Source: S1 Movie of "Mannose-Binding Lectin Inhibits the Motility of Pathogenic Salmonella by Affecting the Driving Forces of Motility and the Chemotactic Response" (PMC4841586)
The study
The authors ask whether MBL, a serum protein of innate immunity that recognises mannose-rich residues on microbial surfaces, has any effect on the motility, flagellar motor rotation, energy source and chemotaxis of Salmonella enterica serovar Typhimurium.

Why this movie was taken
It is the no-MBL condition, cells in plain motility buffer, for comparison with movies of cells given MBL or anti-LPS antibody. The strain is not named in the caption; it is probably st1wt, which has intact flagella and chemotaxis. Live cells in a flow chamber between coverslip and glass slide are seen by dark-field microscopy (40× objective), so cells appear bright on a dark background; there is no fluorescent marker. Single panel, no printed clock or scale bar. The methods give recording at 30 frames per second; the file has 150 frames, but its playback timing and pixel size are not stated. The paper does not identify the large rings or hazy areas.

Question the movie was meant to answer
How do Salmonella cells behave in motility buffer without MBL: do individual cells change position, and in what way?

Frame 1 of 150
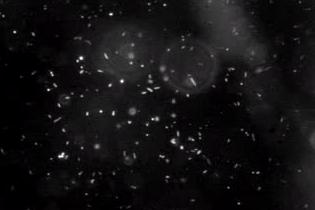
These Salmonella cells are free in buffer, each a short rod that in this species normally carries several flagella around its body. In other work, protons flowing inward across the inner membrane turn each motor; counterclockwise rotation gathers the filaments into a bundle that pushes the cell along a run. When the chemotaxis proteins pass phosphorylated CheY to the motors, some switch to clockwise, the bundle loosens and the cell tumbles to a new heading. MBL could in principle interfere by binding surface sugars such as those of LPS, so this untreated population sets the baseline: how cells move when nothing has bound them.

The population here is mostly dispersed single cells, scattering light as separate short rods or dots pointing in many directions, with no shared alignment to suggest strong flow. The dots are probably rods seen end-on or tilted, and the soft discs cells above or below focus, so the bacteria occupy a depth of fluid. A few sit close together or overlap, as in the compact bright groups, which may be touching cells or pairs not yet separated after division. Flagella are not resolved, and one frame cannot tell swimming from drifting or stuck cells; displacement of individuals must decide that.

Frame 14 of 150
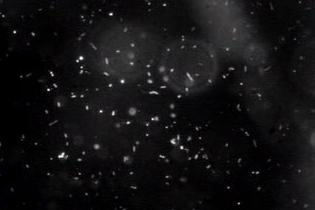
Some of these Salmonella cells are swimming, each on its own heading, so unbound cells do change position in plain buffer. Several rods advance roughly a body length along their long axis, the direction a flagellar bundle would push them. Two neighbours just below the large ring travel in opposite directions, while two rods to their left head the same way and draw together until their images touch end to end. Flow would carry close neighbours together and Brownian motion would not give such directed progress, so flagellar thrust is the likely cause. One advancing rod also rocks from side to side, perhaps because its body wobbles against the turning bundle, as known from Salmonella in other work (PMC6126814).

Many others, including the compact bright groups, keep their places. They are probably stuck to the glass or not swimming, and their stillness also shows the whole field is not drifting. Frames 2 to 5 repeat one image, so that pause is not the cells stopping. No clear tumble has occurred yet, and with playback timing uncertain, true speed cannot be read from these steps.

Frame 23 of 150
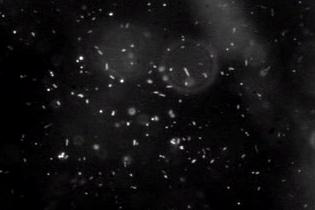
The swimming Salmonella keep to nearly straight paths through this interval, as expected if their bundles still turn counterclockwise and hold a run. Near the lower right cluster, two similarly slanted rods move in opposite directions along their long axes, again arguing against flow. The long rod inside the large ring also slides lengthwise, but by less than its own length; it may be a cell close to division.

The two rods that touched below and left of that ring are both moving the same way, almost end to end, and keep their order. They therefore came close for a moment without sticking, and neither crossed the other. Lower down, one rod swims up beside its neighbour.

To the left of the ring, a small rod swings its axis from one slant to the other while advancing little. This could be a tumble, but a partly attached cell or Brownian rotation would look similar. The compact bright groups stay put, so the population remains mixed.

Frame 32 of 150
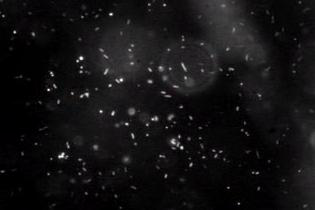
Flagellar propulsion continues in the unbound Salmonella, each swimmer still holding its own heading. The long rod in the large ring slides further along its axis. Lower down, the rod beside its neighbour swims away and leaves the fainter cell behind, so the two were not joined.

The pair below the ring keeps travelling in the same direction, the trailing rod gaining until the two run almost side by side, and a rod just above them goes the same way. Nearby cells stay still and others swim elsewhere, so general flow remains unlikely as the cause.

Left of the ring, the rod whose swing I thought might be a tumble creeps ahead while its axis swings back to the first slant. A swing that reverses fits body wobble against a slowly turning bundle better than a single tumble. Below the ring, what looks like one blurred body changing its tilt is two cells: the upper has swum down onto a still, out-of-focus neighbour and the pair's outline turns as it passes.

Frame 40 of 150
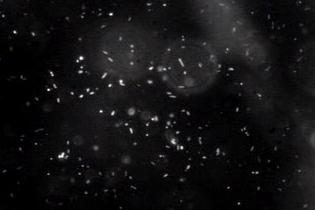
The swimming Salmonella continue their runs, with flagellar thrust apparently steady. The long rod in the large ring slides along its axis, while the pair below and the rod just above them keep moving roughly parallel, in a different direction. To the left of the ring, a small rod runs into the image of a bright, nearly stationary cell and emerges on the far side. It probably passed at another depth, or brushed past without sticking.

The rod that left its faint neighbour keeps advancing on the same course. The rocking rod beside the ring swings once more to the opposite slant while it creeps ahead by less than half its length. It has now made this swing twice, at about the same pace, so a slow, regular turning of the body looks likelier than a tumble.

Below the ring, the cell that had come down onto its still, out-of-focus neighbour emerges on the far side and swims on, leaving the neighbour in place. A compact group farther left also comes apart into separate rods, so not every bright group is stuck.

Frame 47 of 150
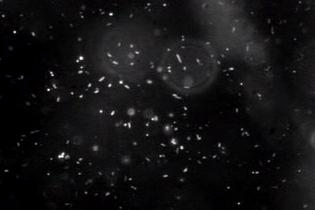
Flagellar thrust still carries individual Salmonella along separate headings, and none makes a clear tumble, so motors in these runs are probably still mostly turning counterclockwise. The long rod in the large ring slides on lengthwise, while the two parallel rods in the hazy disc to its left advance the opposite way. The small rod that passed the bright stationary cell now pulls clear of it, supporting a pass without adhesion. Below the ring, the pair keeps travelling the same way, but the trailing rod closes on its partner until they overlap, so swimming speed probably differs between cells.

Lower down, two small cells converge, overlap and separate, and a rod swims up beside a still neighbour.

Just left of the ring, the rocking rod dims while its axis swings back toward the first slant. It is probably tipping out of the focal plane as its body turns, which suggests the rocking is a motion in three dimensions. Many other cells keep their places.

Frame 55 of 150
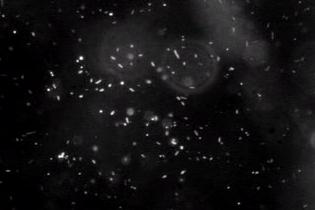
The Salmonella swimmers still hold their runs, and close neighbours still take unrelated headings. Below the hazy disc, one rod travels down and outward, rocking between tilts, while the rod beneath it moves toward the ring and a smaller cell beside them moves upward. Passive transport would not separate neighbours this way, so each cell is probably driven by its own flagella.

Lower down, the rod that reached its still neighbour swims past it and ahead without changing course. The pair below the ring separates after overlapping, as another rod approaches from below.

A bright, blurred spot in the central group resolves into two cells moving apart: a small one heading down and a broad, faint disc drifting the other way. The disc is probably a swimmer well out of focus, so motile cells occupy more than one depth. Between disc and ring, the rocking rod brightens again, as if its body had tipped back into focus. Other cells remain still, and no clear tumble occurs.

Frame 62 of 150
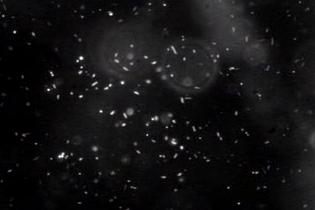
Flagellar thrust keeps most Salmonella swimmers on the headings they already held. Below the hazy disc, two neighbouring rods continue in opposite directions. One has reached a bright, still cell, and whether it sticks cannot yet be told. The outward-bound rod beside them alternates between tilts while holding course, and the rod leaving its still neighbour lower down also keeps its heading. This again suggests bodies wobbling against turning bundles rather than motors switching.

Just below the ring, the rod coming from below converges with one of the pair until the two make a single brighter image, while the fainter partner moves ahead. They may be touching or passing at different depths.

Between disc and ring, the rocking rod swings to the opposite slant for the third time, roughly 22 frames after the last swing, while still creeping ahead. Swings at such an even interval on one slow course fit a body turned steadily by a slow bundle. A tumble would come at irregular times and end in a new heading. The brightest compact group stays put, probably attached.

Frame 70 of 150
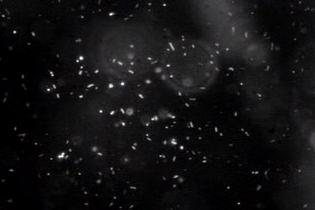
Crossing Salmonella keep their own thrust rather than locking together. Just below the ring, the merged image splits into two rods, one heading up toward the ring and the other away below, while the fainter partner continues separately. That supports a brief contact or a pass at different depths, not adhesion. Left of there, the rod that reached the bright, still cell now overlaps it completely, so attachment remains undecided.

Inside the hazy disc, the two parallel rods hold their course while a third descends beside them on another heading. Lower down, a rod swims up to a faint, still cell, its axis staying close to its direction of travel, so not every swimmer wobbles visibly.

The rocking rod between disc and ring dims almost in place. It dimmed and returned earlier in its cycle, so it is probably tipping out of focus again rather than stopping. The long rod slides on, and the brightest compact group stays put.

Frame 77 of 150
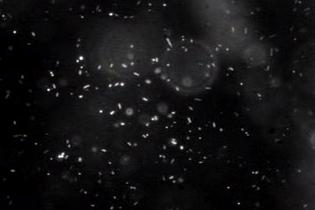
Swimming Salmonella keep their thrust after meeting other cells. Below the hazy disc, the rod that had covered the bright, still cell emerges on its far side and now lies between it and a second still cell. It did not attach, which settles the point I left open. Lower down, the rod that had reached a faint cell swims on and leaves it in place, so neither encounter became adhesion.

Inside the disc, the parallel rods continue toward the ring while the third diverges downward. Another small rod, farther down, swings through several tilts as it advances in one general direction, probably body wobble rather than a tumble.

Between disc and ring, what is probably the rocking rod turns upright and sharpens as a neighbour swims up beside it. Since the first frame it has crept about three body lengths on one slow course, so a fixed tether is unlikely. It is probably a weak swimmer, though Brownian rotation may add to its turning. The brightest compact group remains fixed.

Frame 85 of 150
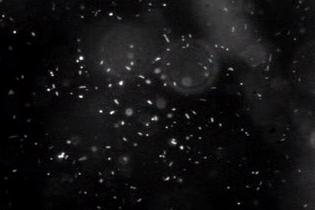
Neighbouring Salmonella keep driving themselves in opposite directions, so their thrust is still individual and apparently steady, with no clear switch to tumbling. Below the ring, two slanted rods close the gap and come side by side while heading opposite ways; at the ring's edge nearest the disc, two small cells also move past each other. The rod that passed its first still cell now covers the second, and another pass or attachment remains possible.

Two swimmers near the central group move off on similar headings and leave their still neighbours in place, so those pairs were not joined. The small rod that had swung through several tilts turns from flat to upright and back while still advancing along one general course. That again favours body wobble over a tumble.

Between disc and ring, the slowly rocking rod and the swimmer beside it merge into one slanted image, so their separate axes can no longer be read. The brightest compact group stays fixed.

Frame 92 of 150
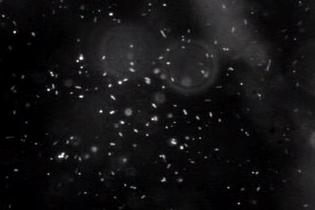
The Salmonella swimmers keep their thrust through close encounters, and attachment still does not follow. Below the hazy disc, the rod that covered the second still cell emerges beyond it and pulls away on the heading it already had, so that overlap was a pass too. Nearby, another rod swims into the image of a still cell between disc and ring; its outcome is open.

Below the ring, the two side-by-side rods slide past each other and separate in opposite directions, as expected for independently propelled cells. The small rod lower down turns from flat to upright and back to flat while advancing on one course. Such a repeating cycle without a new heading strengthens wobble over tumbling.

Between disc and ring, the merged image resolves: the swimmer moves on toward the ring and leaves a faint cell behind. That cell may be the rocking rod tipped out of focus or a different one it had been covering. The brightest compact group stays fixed, and no clear tumble occurs.

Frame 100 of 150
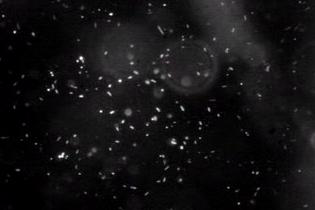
Flagellar thrust still carries these Salmonella through and past one another, with no lasting attachment where an encounter can be followed. The rod that had entered the still cell's image between disc and ring emerges on the ring side, leaving that cell in place, so this too was a pass. Below the ring, the two rods that slid past each other keep separating in opposite directions. Lower down, a compact bright pair divides into two as one cell moves aside, so they were not joined.

The small wobbling rod again turns from flat to upright and back while advancing on the same course, another cycle without a tumble. Farther up, a rod swims into a faint, out-of-focus cell; they may be touching or at different depths. The long rod, probably the one followed from within the ring, now lies outside it and keeps sliding lengthwise. The brightest compact group stays fixed, so motile and probably attached cells still coexist.

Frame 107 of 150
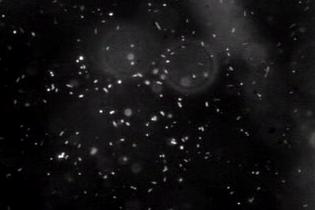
The unbound Salmonella keep their runs, with flagellar thrust apparently steady and no clear tumble. Below the ring, one rod heads up while another on a similar slant moves down and outward past a compact bright cell. The upward rod now lies end to end with a small cell that arrives on a different course, so their encounter is unresolved. At the hazy disc's lower edge, two rods also close until they touch or overlap.

Other encounters end as passes: a small cell moves clear of the faint disc just below the ring, and farther left a rod emerges from another out-of-focus cell. The small wobbling rod repeats its flat, upright, flat cycle while still advancing, again favouring body wobble over motor switching.

Inside the hazy disc, a blurred cell flares to about three times its brightness almost in place, then starts to dim, its outline no sharper than before. No swimmer reaches it, so it is probably a non-swimming cell turning and scattering more light for a moment, not one moving into focus. The long rod slides on, and the brightest compact group remains fixed.

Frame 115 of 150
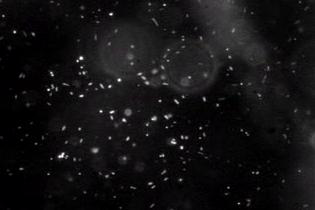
The Salmonella swimmers keep driving on under steady flagellar thrust, and more encounters end without adhesion. Below the ring, the rod that lay end to end with a small cell continues upward while the small cell moves off at an angle, so they were not bound. In the central group, a rod advances toward a still cell and uncovers a faint, out-of-focus cell it had been overlapping; beside it, another rod merges with a small still neighbour, its outcome open.

The rod that passed the compact bright cell now enters the faint cell beyond. At the hazy disc's lower edge, the two rods separate into a slanted line leading to a third cell, so that contact was also brief.

The small wobbling rod turns upright, flat and upright again while advancing, another cycle without a clear tumble. The blurred cell inside the disc settles at about half its peak brightness. It has brightened and faded several times since the start without travelling, as a blurred rod would if it slowly turned in place. The brightest compact group stays fixed.

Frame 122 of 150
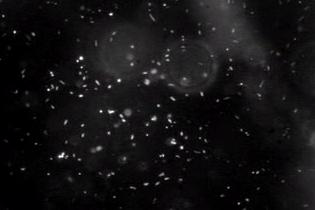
The Salmonella keep crossing one another under flagellar power, and the overlaps left open last time mostly resolve as passes. The rod that had entered the faint cell beyond the compact bright cell comes out on its far side, leaving the faint cell in place. In the central group, the rod that had merged with a small still cell draws away from it, while its neighbour now runs into the still cell ahead, so that contact is open. Below them, a blurred bright spot separates into a staying cell and a departing one, probably a swimmer passing at another depth.

Near the lower edge of the field, two close rods move apart in opposite directions, again unlike flow. At the hazy disc's lower edge, one rod of the slanted line merges with the third cell as the other moves off.

The small wobbling rod swings through a nearly flat tilt to upright while advancing nearly a body length, so wobble remains likelier than a tumble. The long rod slides on, and the brightest compact group stays fixed.

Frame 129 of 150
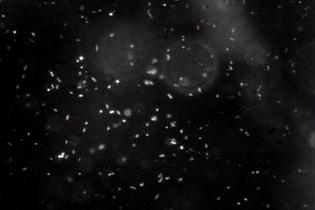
The Salmonella keep driving past one another, and the contact left open in the central group ends without adhesion. The rod that had run into the still cell comes out on its far side and leaves it in place, while the rod that had drawn away from its small neighbour follows on a similar heading toward the same cell. Farther left, an out-of-focus pair widens its gap, so those two cells were probably not joined.

Near the lower edge of the field, one rod heading up and another coming down converge into a single curved image. Touching and crossing at different depths look alike here, so that encounter is open.

The small wobbling rod tips from upright through nearly flat to a slant while advancing about a body length. It swims as fast as a typical swimmer here although its body swings widely about the line of travel, as a body pushed off axis by a working bundle would. No sharp new heading marks a tumble. The brightest compact group stays fixed.

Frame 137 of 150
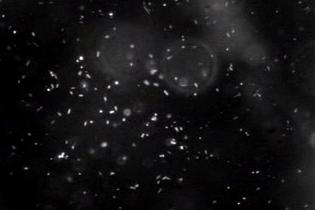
The unbound Salmonella still leave most encounters under their own flagellar thrust. In the central group, the rod that swam clear of the still cell keeps moving away, and its follower now slips past the same cell's edge rather than sticking. Between disc and ring, a compact bright pair separates as one rod heads ringward and leaves its partner, so those cells were not joined. Farther left, two close neighbours diverge, one upward and one sideways.

The curved image near the lower edge breaks into separate small cells, favouring a brief contact or a pass over adhesion. Two new contacts are open: a rod enters a faint, out-of-focus cell left of the central group, and a small cell closes on a bright one below the ring.

The small wobbling rod swings through upright to the opposite slant and back, yet advances about a body length toward a still neighbour, again favouring wobble over a tumble. The brightest compact group stays fixed.

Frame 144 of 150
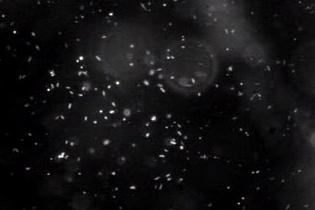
The Salmonella keep swimming independently under apparently steady flagellar thrust, and new encounters begin as older ones end. Below and outside the ring, two rods approach from opposite directions until they lie nearly end to end, so one shared flow cannot explain both paths. Just above them, a rod draws out of a blurred bright cell toward the ring and leaves it in place, another pass without adhesion.

Two contacts remain open. The small cell that had closed on the bright one below the ring now merges with it, and beneath them a rod swims into a small, still neighbour until only one compact image remains. Overlap at different depths would look the same as touching.

At the hazy disc's outer edge, a rod alternates between upright and slanted while descending, again favouring wobble against a turning bundle over a tumble. In the central group, one small cell moves sideways as nearby rods move up. The brightest compact group stays fixed, so motile and probably attached cells still coexist.

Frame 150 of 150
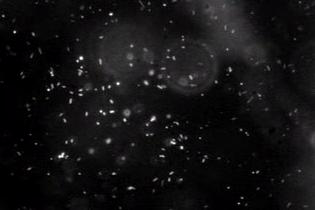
The Salmonella keep swimming independently to the end. Just left of the ring's lower edge, the two rods that had approached end to end slide alongside and still overlap. One open contact ends: in the central group, the rod and its small neighbour separate into two cells. The one merged with the bright cell above has not clearly left. At the hazy disc's edge, the descending rod switches between slanted and upright without changing course, again favouring body wobble.

Without MBL, then, many cells change position by self-propelled runs on unrelated headings, and others stay put. Most followed paths bend smoothly, and clockwise bends outnumber counterclockwise ones about two to one. In other work, Salmonella swimming along glass follows right-handed curves (PMC3406100), so many of these cells probably swim near a surface.

No clear tumble appeared. In *E. coli*, runs last about 1 s and tumbles 0.1 s (PMC8390861), so cells followed for seconds should have turned sharply now and then. Surface suppression of tumbling, mild tumbles or slowed playback could each explain this, so it does not prove constant counterclockwise rotation. Whether brief contacts depend on absent MBL only treated cells can show.

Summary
In other work, inward proton flow turns the motors of *Salmonella*, and counterclockwise rotation bundles the flagella to push the cell along. Here, without MBL, many cells behave as if so driven. The file spans about 5 s if it keeps the 30 frames per second recording rate; frames 2 to 5 repeat one image.

At the start, rods lie in all directions. By frame 14 (about 0.4 s), neighbours advance lengthwise on opposite headings. At mid-movie about 70 followed cells swim and about 120 barely move. Swimmers keep nearly constant speed, and most paths bend smoothly, more often clockwise. The long rod starts inside the ring, crosses its edge between frames 47 and 85 (1.5–2.8 s), and nears the field's upper border by frame 150. Several rods rock repeatedly while holding course, probably from body wobble. Most encounters I could follow ended in separation.

Other cells, including the brightest compact group, keep their places throughout and are probably attached. Some blurred cells, and a few bright ones, creep up to about a body length over the whole movie, mostly in one shared direction, so weak flow probably exists in part of the fluid. I confirmed no tumble.

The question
Yes: many individual cells change position in plain buffer, mainly by steady, lengthwise travel along straight or gently curved paths on unrelated headings, with some rocking. The movie answers this clearly. Frames 14, 23, 92 and 122 show neighbours moving in opposite directions, which shared flow cannot explain, and the headings of all swimmers together cover every direction. Other cells stay fixed over the same frames, so the population is mixed.

The manner of movement is answered only partly. Flagella are not resolved and there is no pixel size. Typical swimmers cover roughly 3 to 4 body lengths per second at the nominal rate, well below the 30 µm/s reported for *Salmonella* along glass (PMC3406100), so the cells are slow or playback is slowed. The sharpest apparent turns checked were nearly all two cells crossing. Mild tumbles or vertical swimming may be missed. MBL's effect needs the treated movies.

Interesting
1. Swimmers curve. Among 82 clean paths, 46 bend clockwise and 25 counterclockwise by more than 10 degrees, the clockwise ones by about 45 degrees. Hydrodynamic drag near glass turns bacteria clockwise (PMC4438609), and in *E. coli* a surface also suppresses tumbles (PMC5082759), which might explain why none was seen. The bending is certain; its cause and the depth of the cells are not. The long rod is an exception: it covers roughly nine body lengths almost straight. Test: track cells at known heights above the glass.

2. Many blurred cells creep the same way while most sharp, still cells stay fixed. They could be non-swimming cells carried by slow flow, giving a passive reference within the movie. The drift is fairly certain; their depth and physiology are not. Test: add beads, focus through depth, and stain for viability and membrane potential.

3. Rocking keeps pace with swimming in two cells. A fast small rod rocks about every 7 frames and a slow one beside the ring about every 22, yet both advance close to one body length per cycle, whatever the true frame rate. Speed and body rotation rise together in other work (PMC6126814), so wobble driven by the bundle fits better than Brownian rotation, and counting tilt changes as tumbles would mislead. Two cells are few, and faster rocking nears the sampling limit. Test: high-speed imaging of labelled flagella.

